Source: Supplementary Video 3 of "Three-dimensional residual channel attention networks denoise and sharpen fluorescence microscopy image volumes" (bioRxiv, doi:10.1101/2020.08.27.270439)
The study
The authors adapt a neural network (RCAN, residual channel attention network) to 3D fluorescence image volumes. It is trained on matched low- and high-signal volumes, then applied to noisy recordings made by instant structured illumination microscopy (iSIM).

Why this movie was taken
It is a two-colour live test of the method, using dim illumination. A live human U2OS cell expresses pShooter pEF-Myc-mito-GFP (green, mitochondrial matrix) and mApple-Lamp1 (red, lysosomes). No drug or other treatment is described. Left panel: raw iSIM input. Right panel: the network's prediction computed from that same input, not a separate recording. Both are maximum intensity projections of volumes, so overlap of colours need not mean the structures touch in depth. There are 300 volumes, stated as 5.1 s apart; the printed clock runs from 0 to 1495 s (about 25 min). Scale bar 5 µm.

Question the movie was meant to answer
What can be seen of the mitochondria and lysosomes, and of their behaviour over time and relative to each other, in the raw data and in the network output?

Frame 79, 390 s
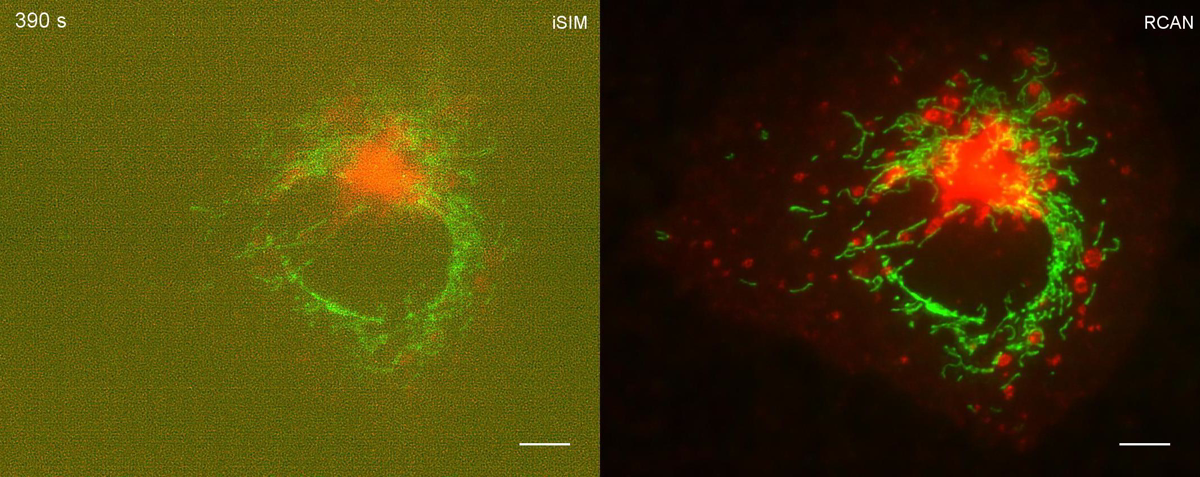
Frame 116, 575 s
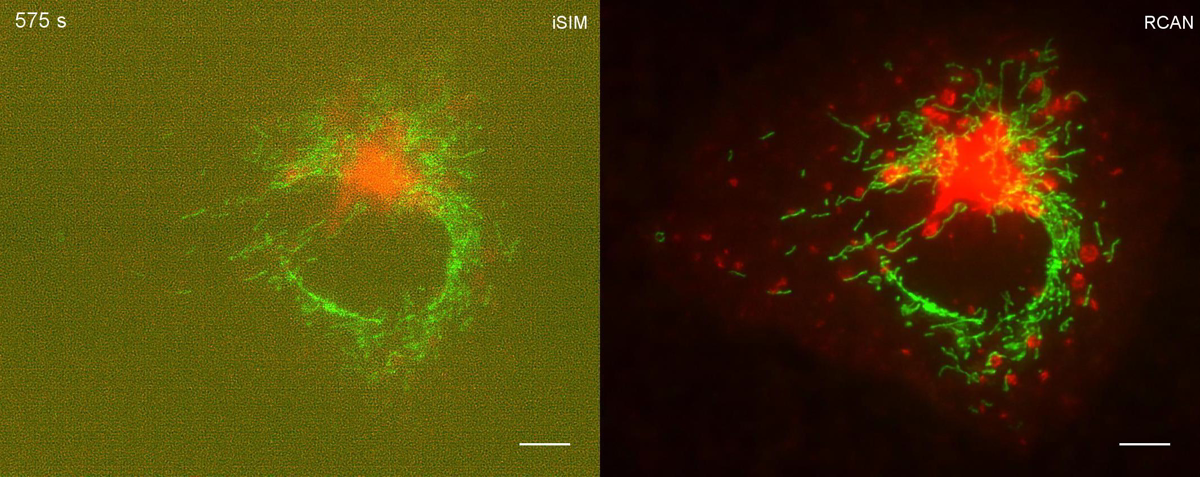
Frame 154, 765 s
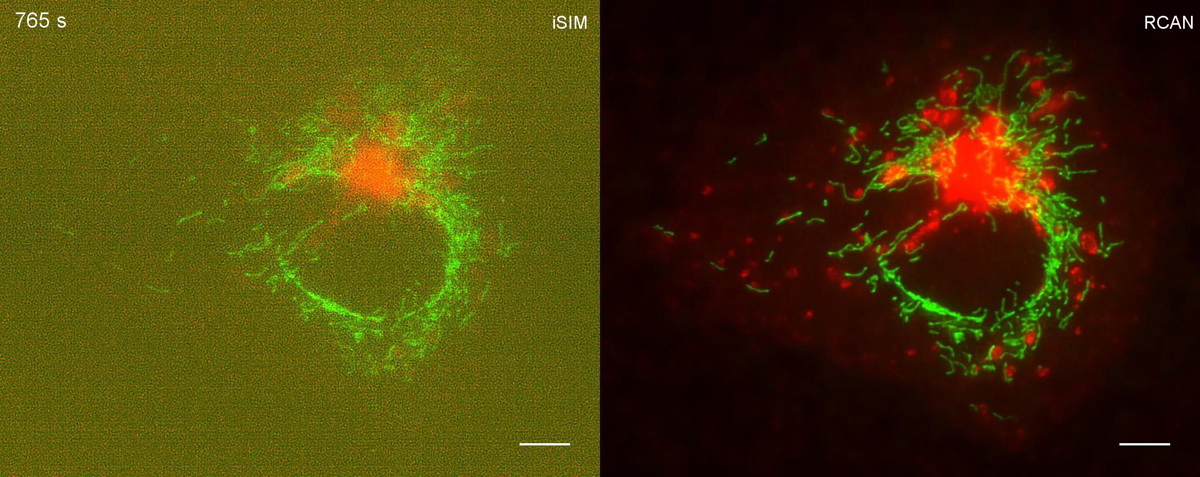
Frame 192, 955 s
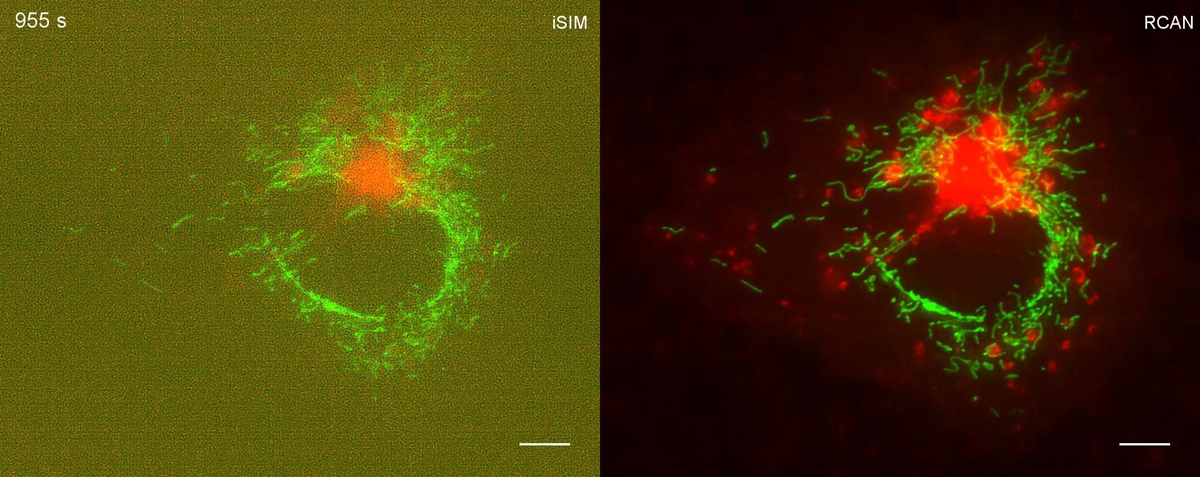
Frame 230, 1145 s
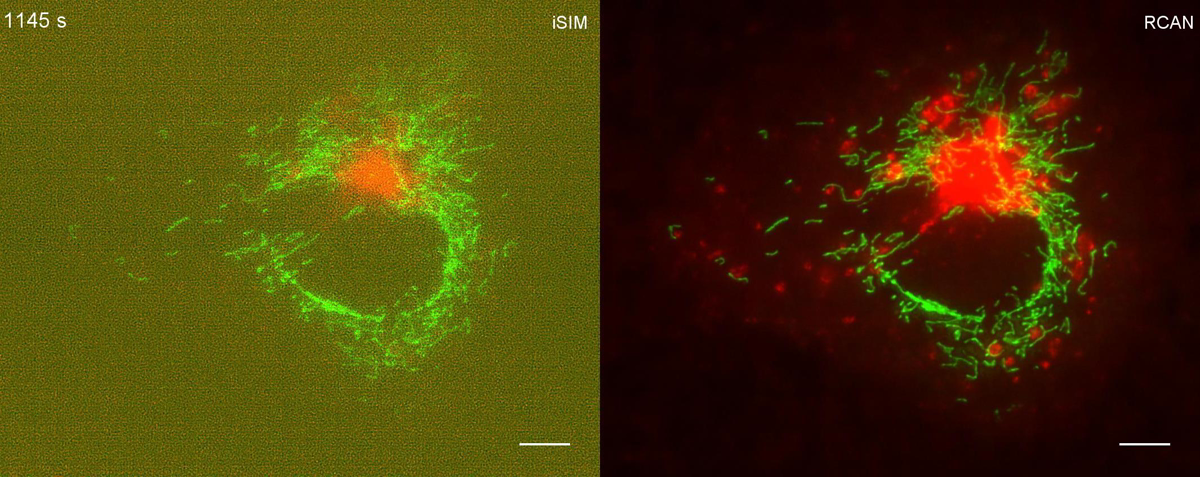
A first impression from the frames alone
A freshly separated mitochondrial piece rides outward with Lamp1, then is left behind. Frames: the tubule thins at about 680 s and breaks by about 710 s. Its outer piece moves about 2 µm outward with the Lamp1 tip by 765 s but does not return with it at about 840-855 s. Known: organelles can hitchhike through tethers. Inference: a one-way or releasable link, or use of one track with different motors; pulling might also have helped the break. Raw data support the gap opening, but fine shape rests on the prediction.

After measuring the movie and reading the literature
Mitochondrion moves out with lysosomes, then follows back
In one event in one cell, a short mitochondrion cupping a lysosome-rich arm separates from its neighbour and moves about 2 µm outward with the arm; it is not simply left behind, because a mitochondrial end at the same place, perhaps the same piece, follows the arm back.

The tests that would settle this cannot be run here: the movie is a projection with no depth, no contact reporter and no tether disruption. The one available test of whether this site moves together more than the rest of the cell came out against it: red/green flow correlation at the arm is 0.15-0.50, against a cell-wide median of 0.40. Everything below is one event in one cell.

A thin mitochondrion lies against the tip of a Lamp1-rich arm beside the nucleus. The first reader saw it break from an inner mitochondrion near 710 s, ride outward, and be left when the arm withdrew. The first two parts hold; the last is mostly wrong.

The weakest point of the bridge drops to background between frames 142 and 143 in the network output, and the dim raw bridge falls too. The fragment's inner end then travels 1.7 µm outward by frame 161 while the Lamp1 tip advances 2.15 µm; a parallel mitochondrion moves 0.35 µm and a dot none. Raw pictures show the same course.

Two things change the story. First, the piece was not freshly made. It was a separate rod through frame 112, then within one interval shifted and joined, or merely abutted, the inner mitochondrion. Raw intensity barely changed, so matrix fusion is unproven. The later break may be undocking rather than division; whether pulling helped is untested.

Second, a mitochondrial end does come back with the arm. In frames 168-186 one limb of the U-shaped fragment shortens while the other lengthens toward the retreating Lamp1 edge. From frame 172 on, a mitochondrial end sits a median 0.15 µm from the Lamp1 tip, with velocity correlation 0.81 (raw green 0.82; shift-null limit below 0.39). Neighbour and dot give -0.02 and 0.05, but the inner stump 0.27 (p = 0.06), and late positions of stump and neighbour correlate at 0.6-0.7. That end later belongs to a mitochondrion continuous with the left-hand group; that it is the same piece is inference.

A lasting, sliding contact fits best, narrowly ahead of shared flow or track. It is not rigid: Lamp1 overshot and withdrew before the break while the mitochondrion barely moved, and the gap reached 1.4 µm.

The source paper counts fission, fusion and contact in 16 cells but shows neither this event nor co-movement in Fig. 1f-g or the passages read. A 2017 SIM study already reported mitochondria moving with lysosomes and one transferred by end attachment, stretching and release. What is left as new is only the setting.

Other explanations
Rivals overlap, so figures do not sum to 100.
1. Shared local flow or shared track without a tether (about 40%). For: whole-cell red/green flow correlation is 0.345 at zero offset, 0.19 at 1.6 µm, 0.08 at 3.2 µm (time-shuffled 0.02); median tile r 0.40, four tiles at this arm 0.15-0.50; stump and late neighbour position correlations. Against: the adjacent parallel mitochondrion moved outward while the arm withdrew in frames 168-186 (r = -0.67).
2. Steric pushing by the arm on the outward leg (about 20%). For: the U wraps the front of the advancing tip. Against: cannot explain the inward following.
3. One-way or releasable link, the first reader's reading (about 10%). Against: inward following. It survives if the later green end is another mitochondrion.
4. Pulling caused the break (cannot tell, about 20%). For: break at the onset of outward movement. Against: the join was recent and weak, so undocking is enough.
5. Network or display artefact (below 5% for the motion; about 35% for true continuity at frames 113-142). Raw shows motion and gap, but RCAN is computed from the same raw data and is not independent support.

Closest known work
Nearest, opened: PMC5670236, Nat Commun 2017, dual-colour SIM: small mitochondria remain bound to a lysosome and move with it; one mitochondrion held by one end attaches by its other end to a second lysosome, stretches about 10 min, then detaches from the first. Same: co-movement, end attachment, stretching, release. Left as new: only the setting, a multi-lysosome arm going out and back, with a join and separation between mitochondria.
PMC10998583 (opened): pulling force drives a thin-tail type of mitochondrial fission, citing hitchhiked organelles as a source of pull. Differs: no lysosome tracking in the passages read.
PMC11318672 (opened): mitochondria hitchhike on tubular ER, 'catch-release-recatch'. Differs: partner is ER.
PMC9437119 (opened): untethering of lysosomes, citing Rab7/Drp1 control of mitochondrion-lysosome and inter-mitochondrial untethering.
PMC7478960 (opened): motor-driven mitochondrial tubulation; no lysosome transport in the passages read.
PMC6726396 (Wong 2019b, lysosomal regulation of inter-mitochondrial contact fate and motility): not openable; from its title probably close to the join-and-release part.
PMC8429648, PMC9314359 (search openings only): lysosomes at division sites; induced contacts causing fission.

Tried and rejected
Automatic segmentation of the fragment merges with neighbours from about frame 151 (and at 149). Outer-edge track 'gout' was pinned to the search limit, discarded. The track before frame 143 is noisy, so no correlation is claimed there. Length tracing in frames 150-171 ranged 1.96-2.90 µm, too variable to prove identity. Dense flow detects local co-motion (0.345 against 0.02 shuffled) but does not single out this site. Tracks were median-filtered and velocity windows overlap; the circular-shift null allows for this only in part. Bleed-through as source of the green front: judged unlikely because the raw filament ends where red begins. The red tip uses a fixed threshold on a bleaching, display-scaled RCAN channel, so slow late drift may be partly threshold-driven; the raw green front drifts too.

